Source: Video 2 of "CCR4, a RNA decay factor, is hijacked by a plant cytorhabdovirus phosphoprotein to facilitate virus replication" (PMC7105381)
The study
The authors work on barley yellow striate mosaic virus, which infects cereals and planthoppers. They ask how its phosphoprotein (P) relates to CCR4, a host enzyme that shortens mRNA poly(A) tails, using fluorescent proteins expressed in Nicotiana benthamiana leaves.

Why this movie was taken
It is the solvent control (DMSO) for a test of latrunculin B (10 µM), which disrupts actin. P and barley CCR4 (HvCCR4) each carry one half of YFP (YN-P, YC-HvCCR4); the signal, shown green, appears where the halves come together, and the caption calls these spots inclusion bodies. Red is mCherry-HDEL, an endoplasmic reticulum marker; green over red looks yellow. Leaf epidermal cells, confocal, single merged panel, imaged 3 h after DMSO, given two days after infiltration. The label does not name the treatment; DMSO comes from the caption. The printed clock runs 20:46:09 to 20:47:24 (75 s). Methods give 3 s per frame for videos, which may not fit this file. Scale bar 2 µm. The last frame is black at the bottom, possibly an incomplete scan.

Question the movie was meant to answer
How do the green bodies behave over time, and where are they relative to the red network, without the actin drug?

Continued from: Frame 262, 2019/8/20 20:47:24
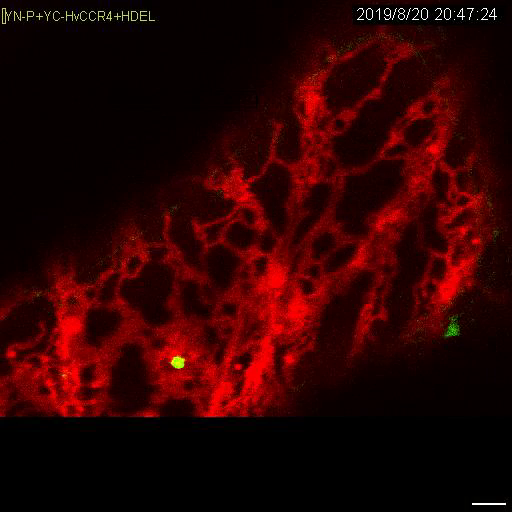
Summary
In the cortical cytoplasm of this leaf cell, an ER network is continually rebuilt while compact P–HvCCR4 bodies move among its strands. At 20:46:09 the ER is open polygons, with one medium body (about 0.8 µm) and smaller ones. The medium body jostles, makes a burst at 20:46:27–20:46:33, then pauses on an ER strand. From 20:46:51 a larger body streams along the opposite flank toward the narrow end, reaching about 2 µm/s at 20:47:00 as ER gathers into a cable, and leaves view by 20:47:03. The medium body then runs the other way, 1.9 µm/s at 20:47:12, slows, and parks by 20:47:24, roughly 13 µm from its start. In plant cells generally, myosins on actin drive such streaming; here actin is unlabelled. Signal at the cell margin stays put within each interval but creeps about 1 µm over the movie, too little to explain these runs.

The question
In DMSO, the bodies stay compact and alternate between pauses and runs of up to about 2 µm/s. They remain beside, within or overlapping ER: the medium body lies at an ER strand at 20:46:45, in a mesh beside tubules at 20:47:00, and in dense ER at 20:47:15. The runs show best at 20:46:54–20:47:00 and 20:47:09–20:47:15. The movie answers clearly that bodies move, and partly where they lie, because one optical section and 3 s steps cannot separate attachment from proximity, and small bodies were often matched uncertainly. Alone it cannot show actin dependence. In the paper's latrunculin B movie, the tracked bodies stay within about 0.3 µm of their start for 78 s and the ER hardly changes, so both motions probably need actin, although this compares only one field per treatment.

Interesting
1. Two bodies reach similar top speeds in opposite directions, at different times, in neighbouring regions. This could mean oppositely oriented actin bundles sharing a motor class; local cytosolic flow is the alternative. Confidence is moderate. Test by imaging Lifeact faster, with inert beads or dominant-negative myosin XI tails.

2. The medium body's HDEL overlap rises and falls as its ER surroundings change, and the large body reaches its cable's tip with less overlap. ER contact may be transient or sliding, or overlap may just reflect ER above and below; some signal persists even when the body lies in a mesh, so bleed-through may contribute. In other work, granules of this virus's GFP-P were tethered to ER at molecular distances (PMC8887900), so a sliding contact is plausible. Confidence is moderate for changing overlap, low for contact here. Test with z-stacks, an ER–body proximity reporter, or correlative electron microscopy.

3. The medium body looks roughly round before its fast run, slightly elongated during it, and nearly round again at the end, and I saw no clear fusion or splitting. It could be a cohesive condensate or a solid aggregate. GFP-P granules without added CCR4 fuse and partly recover after bleaching (PMC8887900), which favours a condensate, but stable split-YFP could itself promote cohesion. Confidence is low. Test with FRAP on P–HvCCR4 bodies carrying intact fluorophores and by following body encounters.

